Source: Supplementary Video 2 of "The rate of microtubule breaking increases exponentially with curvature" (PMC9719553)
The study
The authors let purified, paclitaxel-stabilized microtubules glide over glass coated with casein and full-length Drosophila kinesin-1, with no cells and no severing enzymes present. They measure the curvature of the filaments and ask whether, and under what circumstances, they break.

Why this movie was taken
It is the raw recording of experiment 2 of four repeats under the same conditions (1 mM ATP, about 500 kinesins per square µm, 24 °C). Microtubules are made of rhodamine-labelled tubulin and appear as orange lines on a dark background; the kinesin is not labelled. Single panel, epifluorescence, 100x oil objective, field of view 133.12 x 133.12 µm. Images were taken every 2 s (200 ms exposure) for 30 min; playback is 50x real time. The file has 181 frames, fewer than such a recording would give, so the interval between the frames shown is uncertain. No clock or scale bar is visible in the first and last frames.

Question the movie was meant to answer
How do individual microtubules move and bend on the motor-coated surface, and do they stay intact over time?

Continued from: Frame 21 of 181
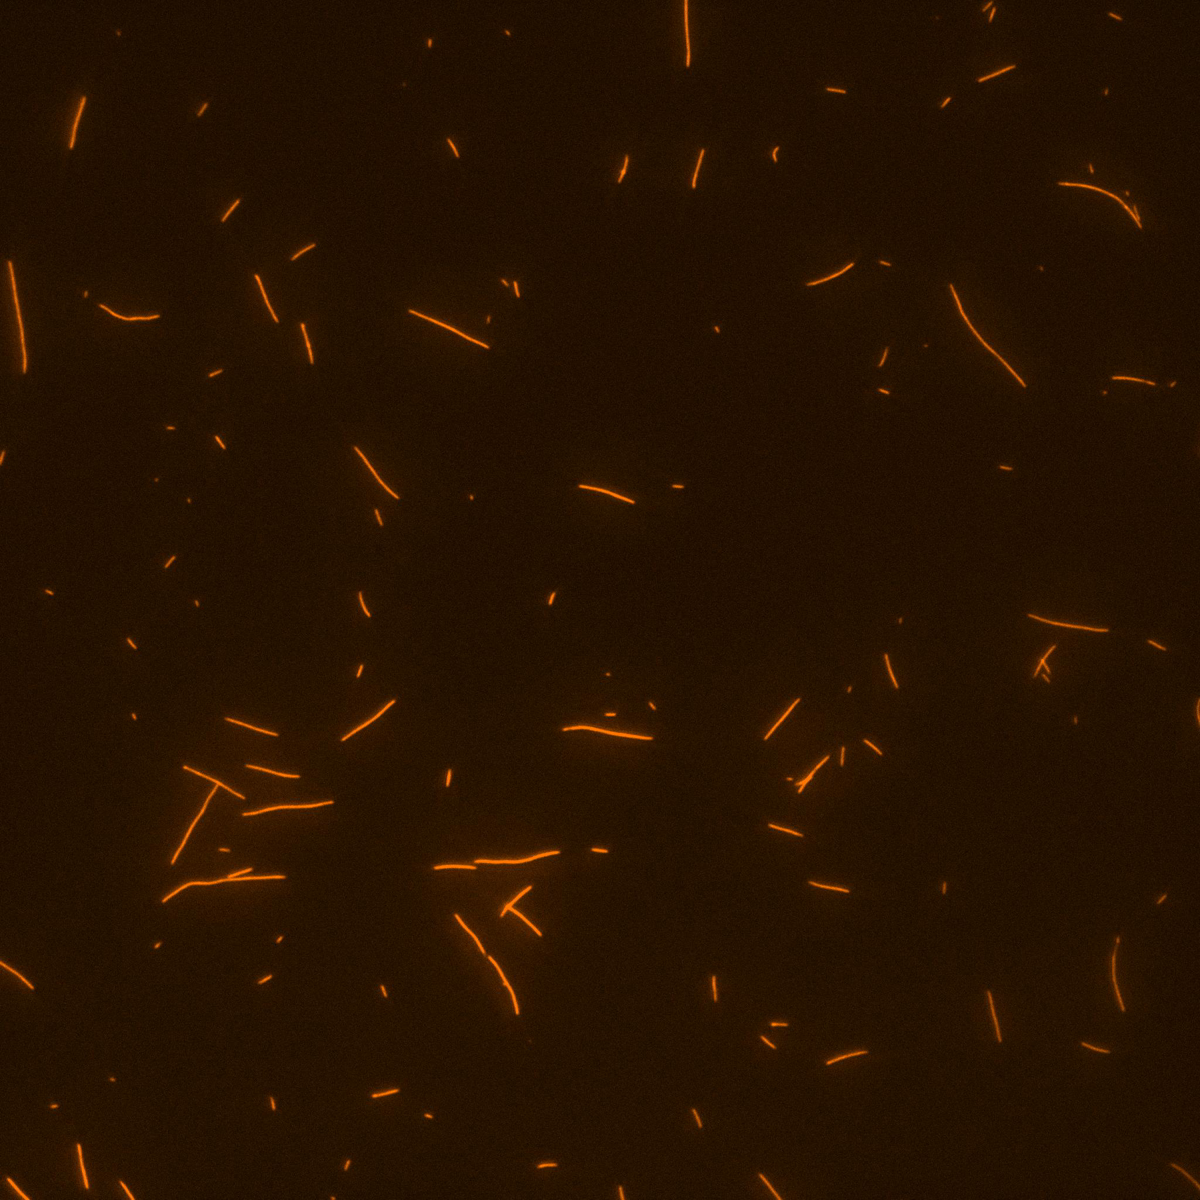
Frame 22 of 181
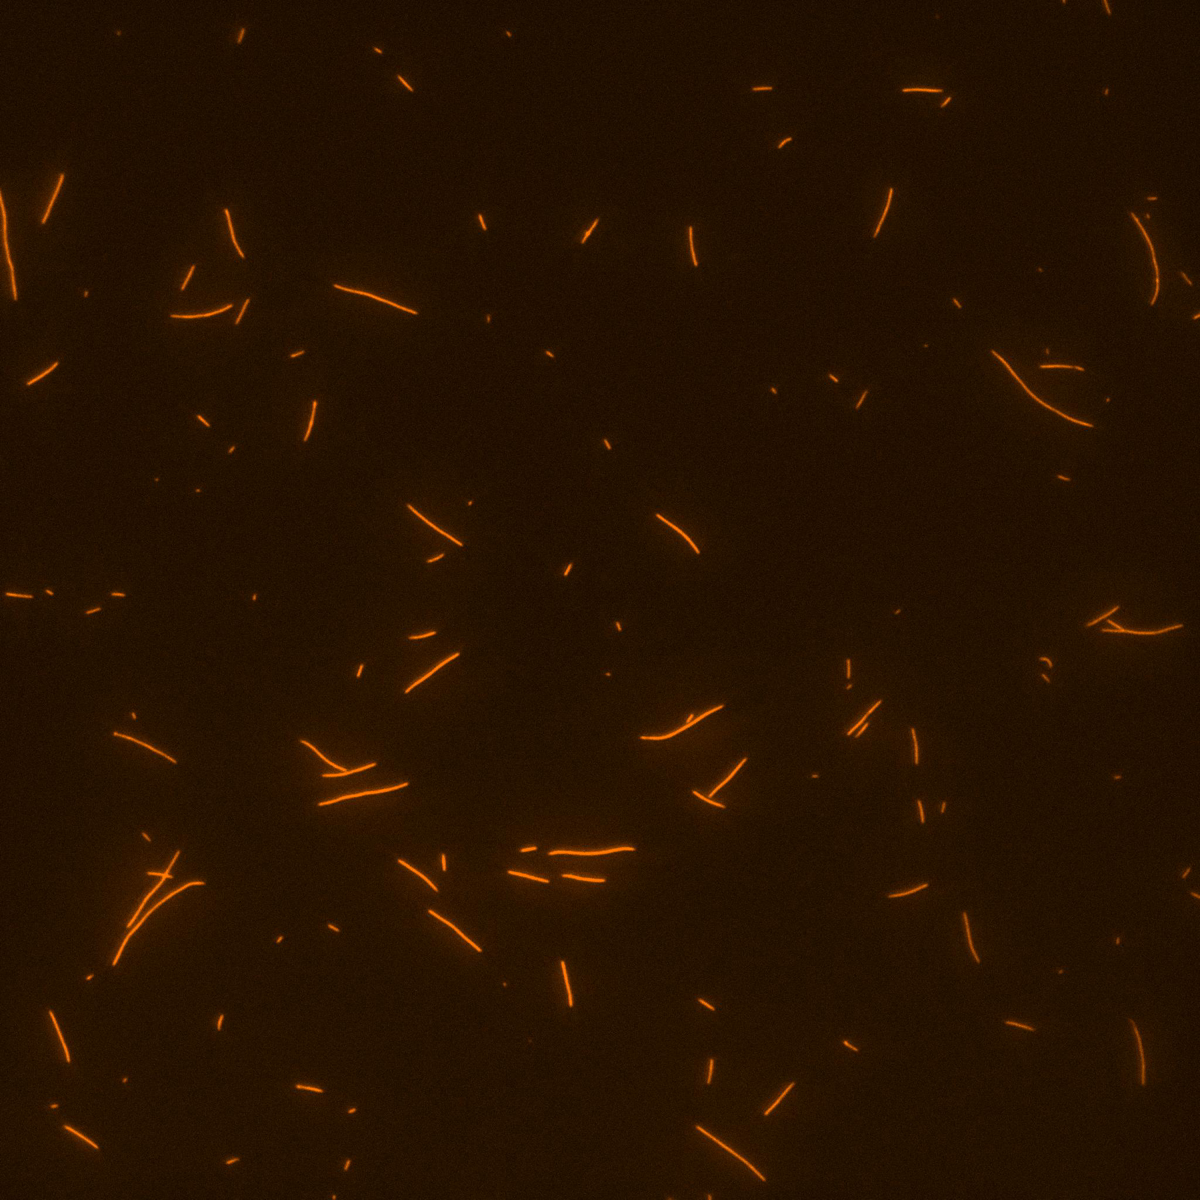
The kinesins now carry both pieces of the candidate break the same way, up and to the left, each advancing about 8–9 µm and keeping its length (roughly 5.5 and 7 µm). That was the prediction for fragments of one polar lattice, so a break is better supported. Their gap has widened from under 1 µm to about 2.5 µm, and the rear piece's leading tip has strayed off the front piece's track, so the two are mechanically independent and steered by separate motors. It is not proof: just above, another end-to-end pair also glides in one direction and separates sideways, so two same-polarity filaments in tandem remain possible.

Crossings still leave microtubules whole. Both arms of the T glide apart at unchanged length, and the 14 µm filament bends through an arc of roughly 12 µm radius without a visible gap. The upper-right arc turns in the same sense yet again, which further favours a curved lattice, though persistent chance steering could do the same.

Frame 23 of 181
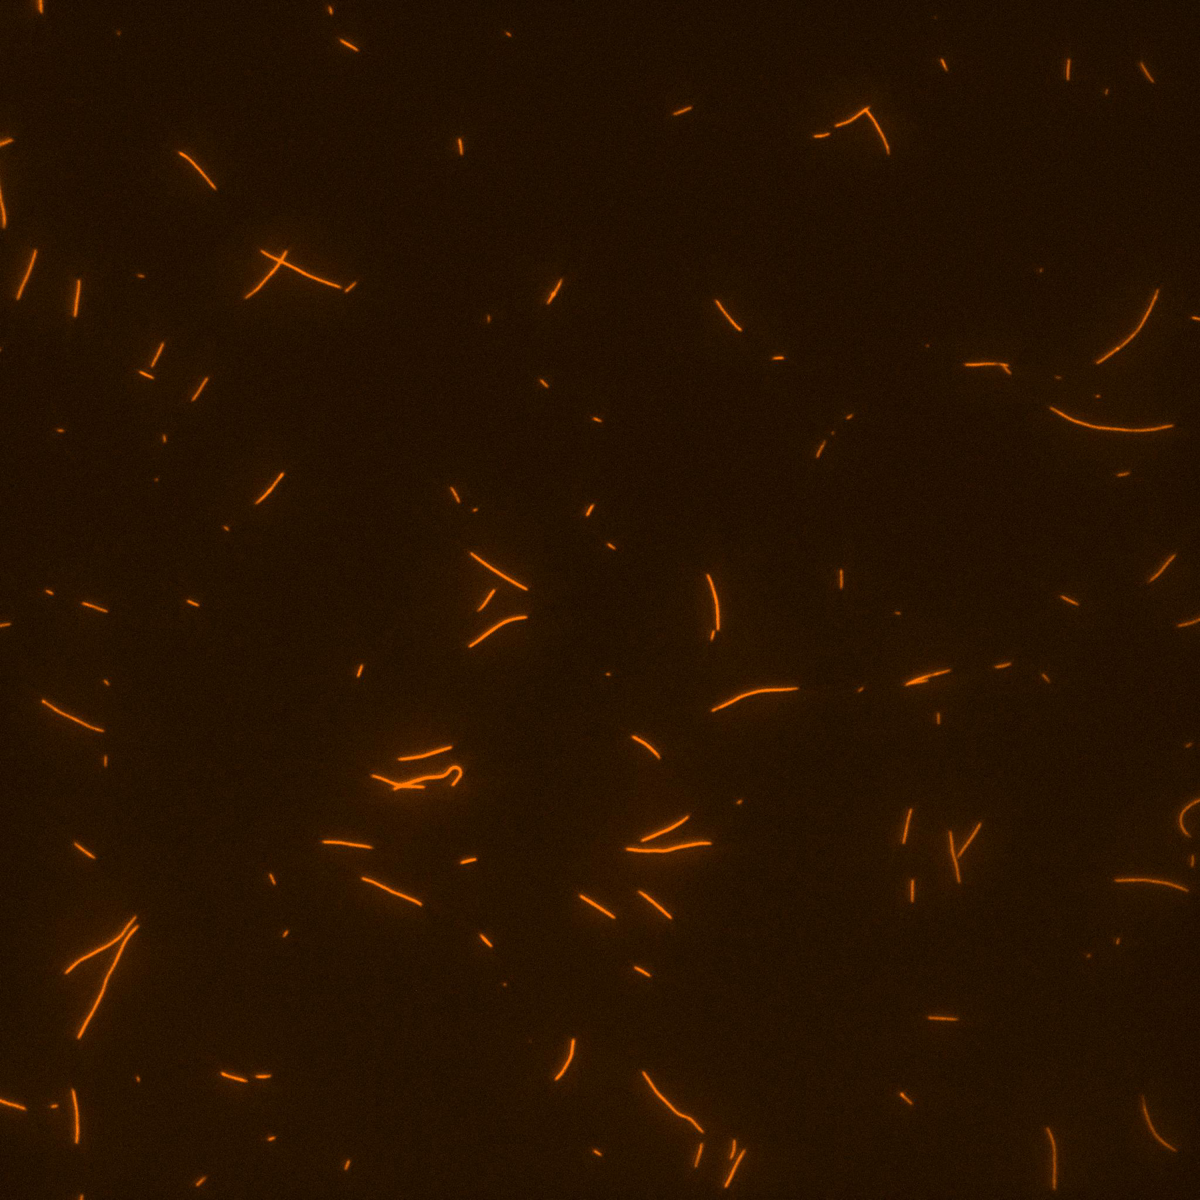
The kinesins have produced this movie's clearest buckle. Of three microtubules gliding the same way left of centre, the 10 µm one has curled its leading end into a hook of about 1 µm radius. Its trailing end still advanced about 8 µm, so the motors behind kept stepping at full speed. Probably the tip caught partway, perhaps on an inactive kinesin or surface defect, and the filament shoved from behind folded where few motors held it. No obstacle is visible, and its two neighbours pass unbent and roughly keep their lengths. The hooked contour remains continuous at about 10 µm, so this bend, far tighter than that at the candidate break, has not visibly severed it.

The candidate's two pieces keep their lengths and again travel about 8 µm, but the front one has veered and their headings now diverge. That confirms independent steering without settling whether they were once joined.

The lower-left 14 µm microtubule has largely straightened, so its bend was elastic.

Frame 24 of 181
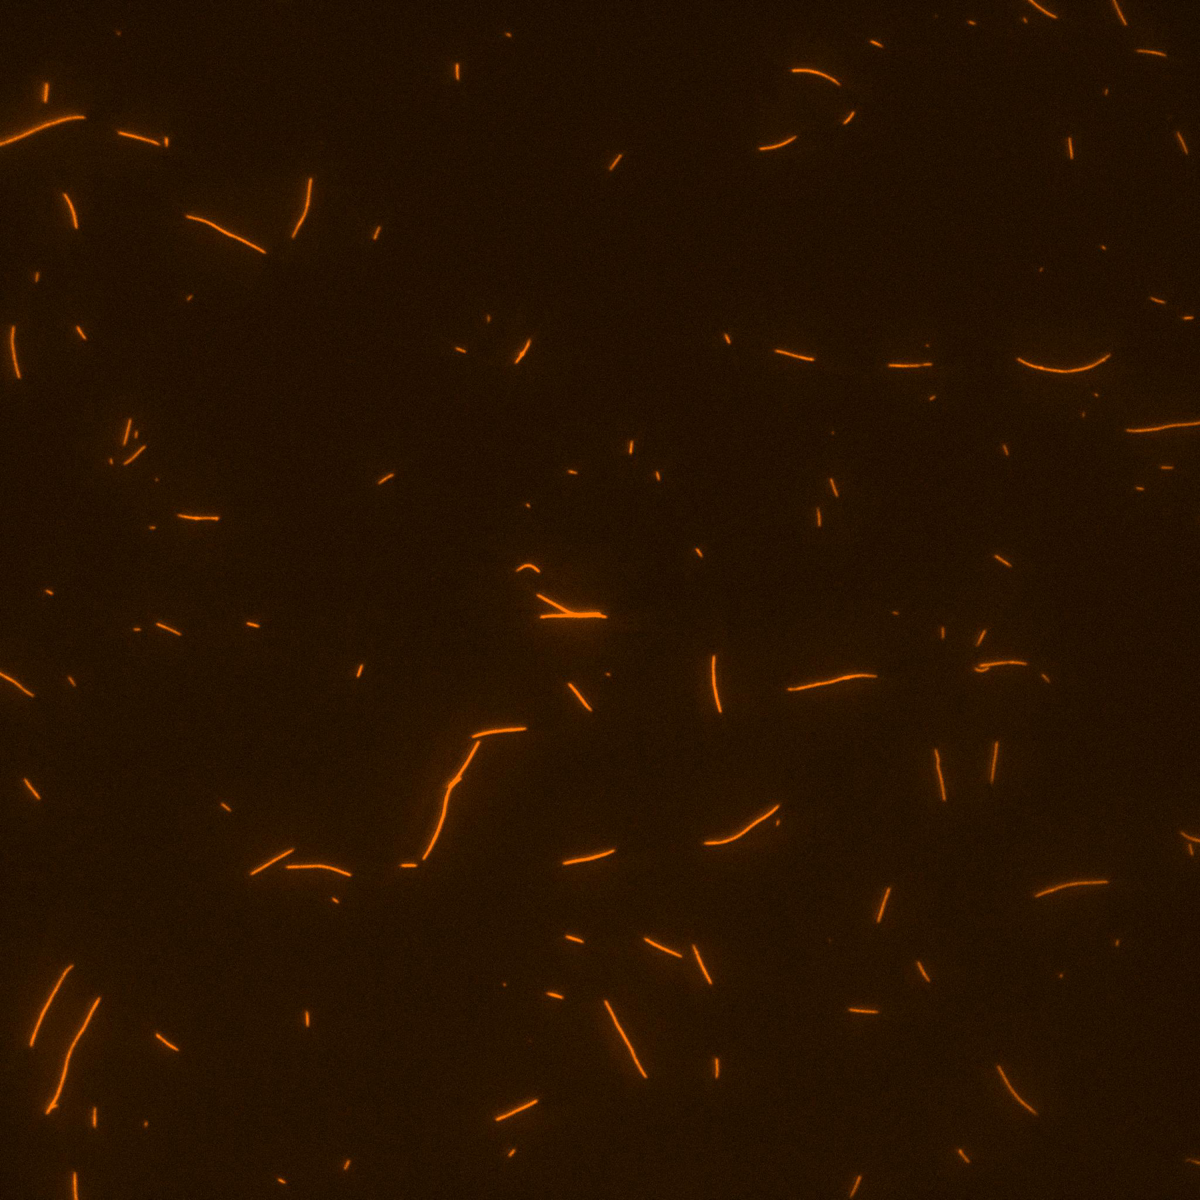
The kinesins carry the hooked microtubule straight through its own bend, reversing its heading. Its front now runs down toward the lower left, about 8–9 µm beyond the hook, while its tail has just reached the former bend. The body has unfolded to a gentle bow and still measures about 10 µm, so a radius near 1 µm was reversible and did not sever it. Because the tip either freed itself quickly or never stopped, my earlier suggestion of a caught tip is weaker; motors may simply have steered it through a U-turn.

The apparent 14–15 µm filament is probably this microtubule end to end with its 6 µm neighbour, which turned upward past the hook. The short piece near the front probably arrived separately.

Near the centre, two converging 7 µm microtubules now overlap side by side, one bending into line with the other, perhaps by tip deflection. The candidate break's pieces keep their lengths, leaving their origin unresolved.

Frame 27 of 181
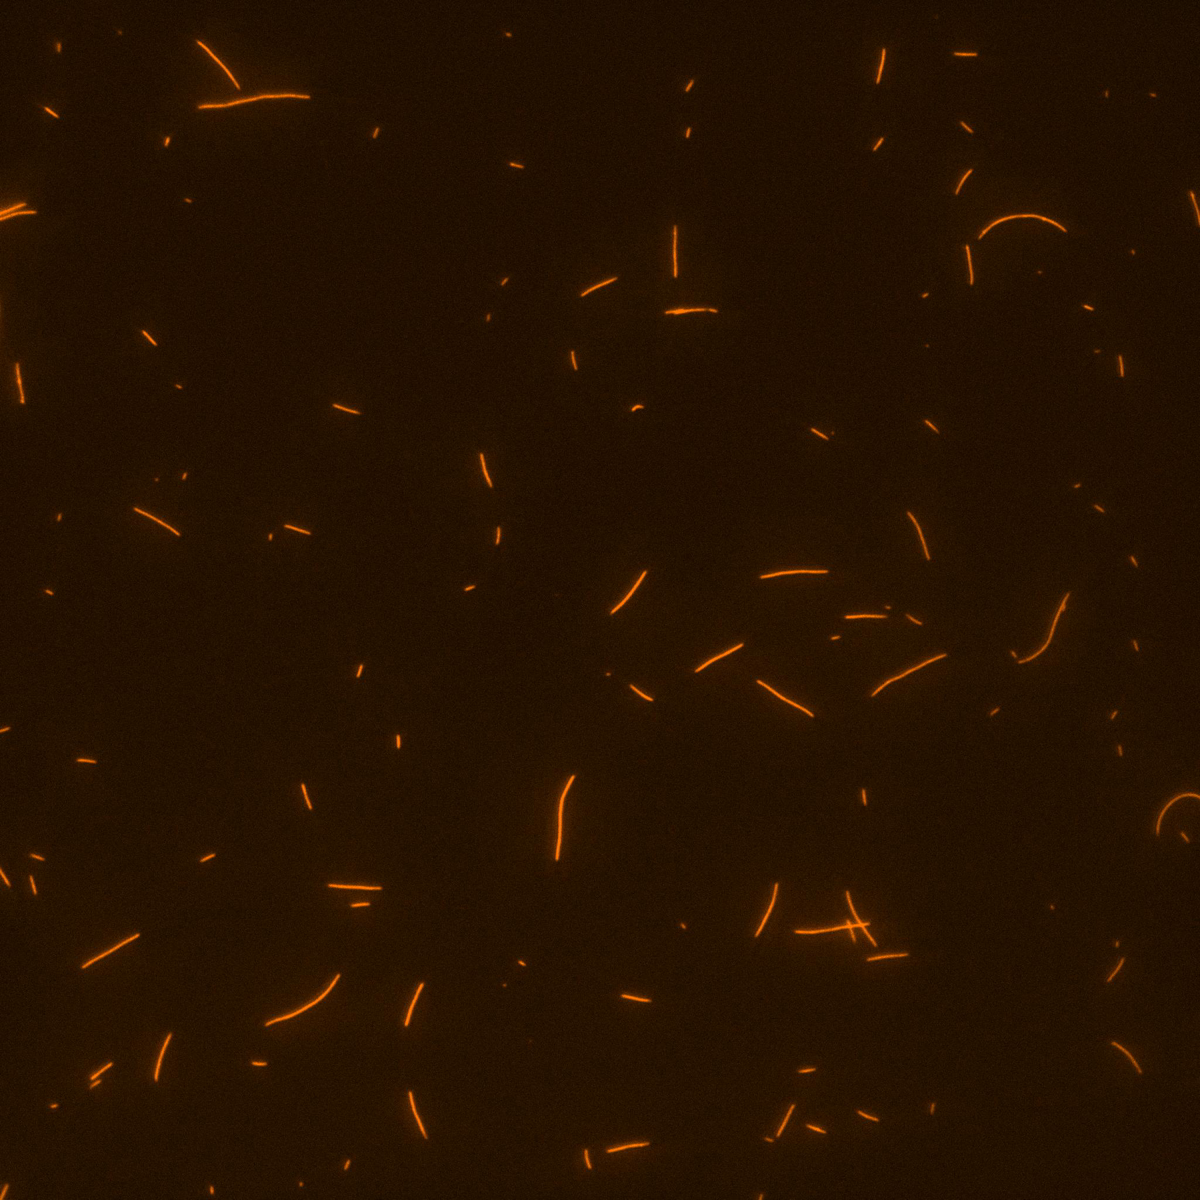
The kinesins have folded and unfolded another microtubule without visible breakage. In the upper left, a filament of about 7 µm gliding upward collapsed into a compact S, with bends under about 1 µm in radius. Its body bunched just beyond its former leading tip, which suggests that the tip stalled while motors behind kept stepping. By the next frame it was nearly straight and heading up and left; it still measures about 7 µm and again advances over 8 µm per frame. No obstacle is visible, so an inactive motor or surface defect remains a guess.

The 10 µm filament that made the U-turn has glided on for three frames at unchanged length, arguing against delayed failure so soon after bending. The central side-by-side pair diverges with both filaments whole, so they were not bundled.

The upper-right arc has turned clockwise by about 180° since the last note, roughly 60° per frame. At that rate it has come round about one and a half times since frame 18, on a track of about 8 µm radius. Such persistence makes a curved lattice more likely than chance steering.

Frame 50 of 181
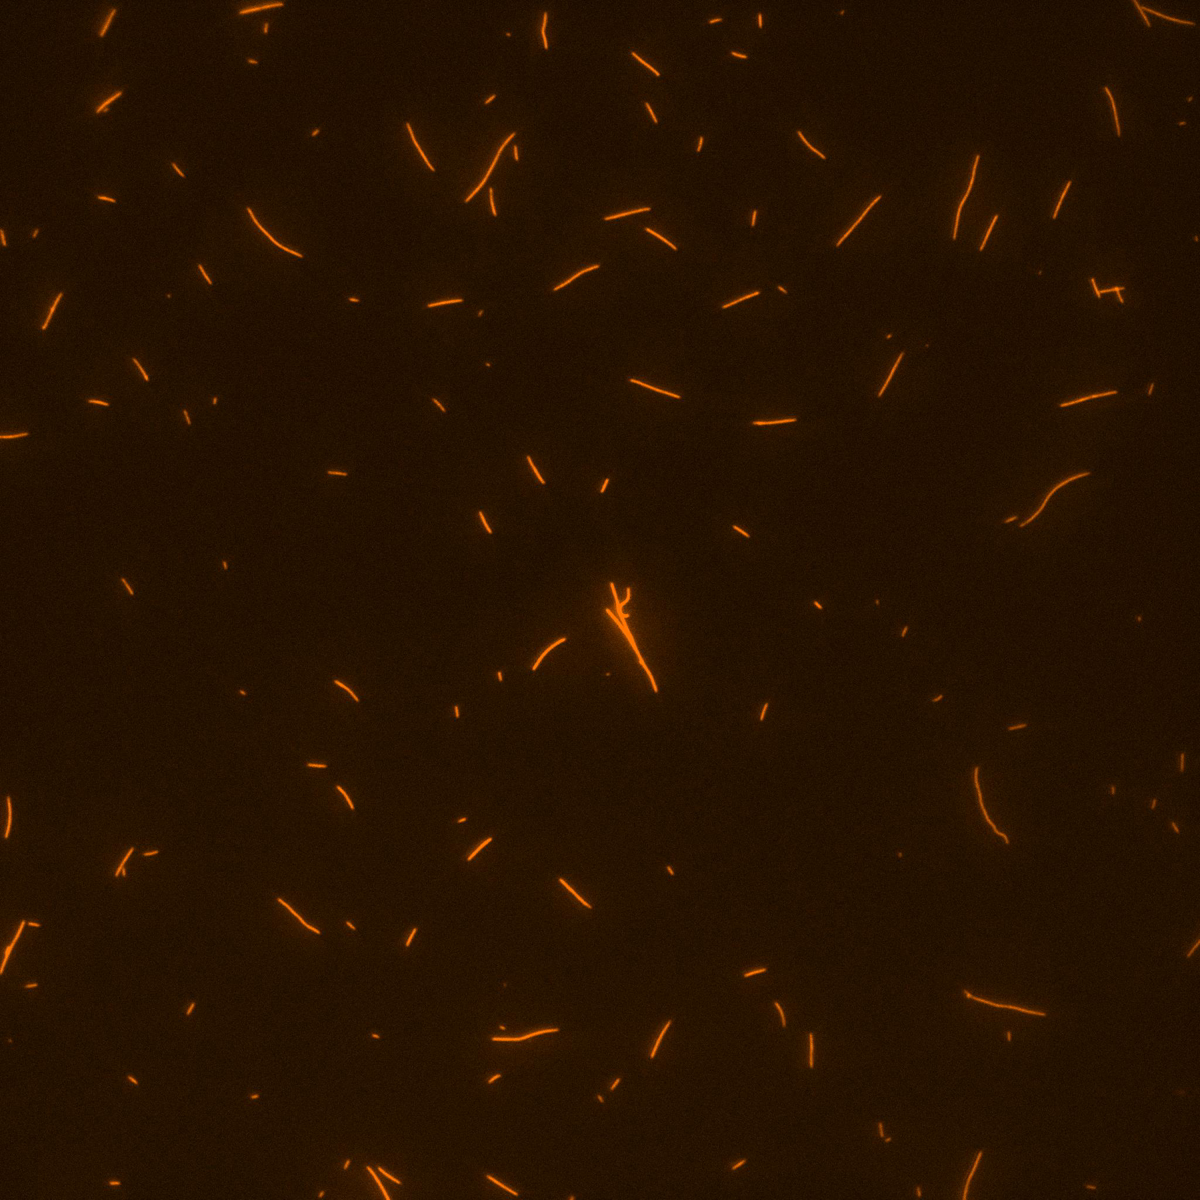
Over about 23 frames, nearly 4 minutes if frames are 10 s apart, kinesins repeatedly buckled microtubules hard without visibly cutting them. In the upper right, two filaments of about 10–12 µm crumpled for two frames (41–42) into a sharp hairpin and a zigzag with bends near 1 µm radius. One frame later, nearly straight filaments of about 9–11 µm were leaving the site, so both probably survived. Lower right, a filament of about 7 µm wound into a spiral and kept the same place and shape for three frames. Free gliding would have carried it over 15 µm, so it was probably stalled rather than circling. By frame 44 it had unwound, apparently whole.

The candidate break can no longer be followed. Filaments of at least 9 µm average about 9 per frame in this interval, against about 12 before, a modest fall that turnover of the field could explain. Some specks have not moved.

Near the centre, several microtubules have recently converged into a branched cluster: two long ones share part of their path at a shallow angle. A splitting lattice could look similar, but the bright shared stretch favours overlap. In the upper right, a zigzag of straight strokes is probably several short filaments touching, since short ones were approaching one frame earlier. It lies within a few micrometres of one of the crumpled filaments, which modestly revives a local surface defect.

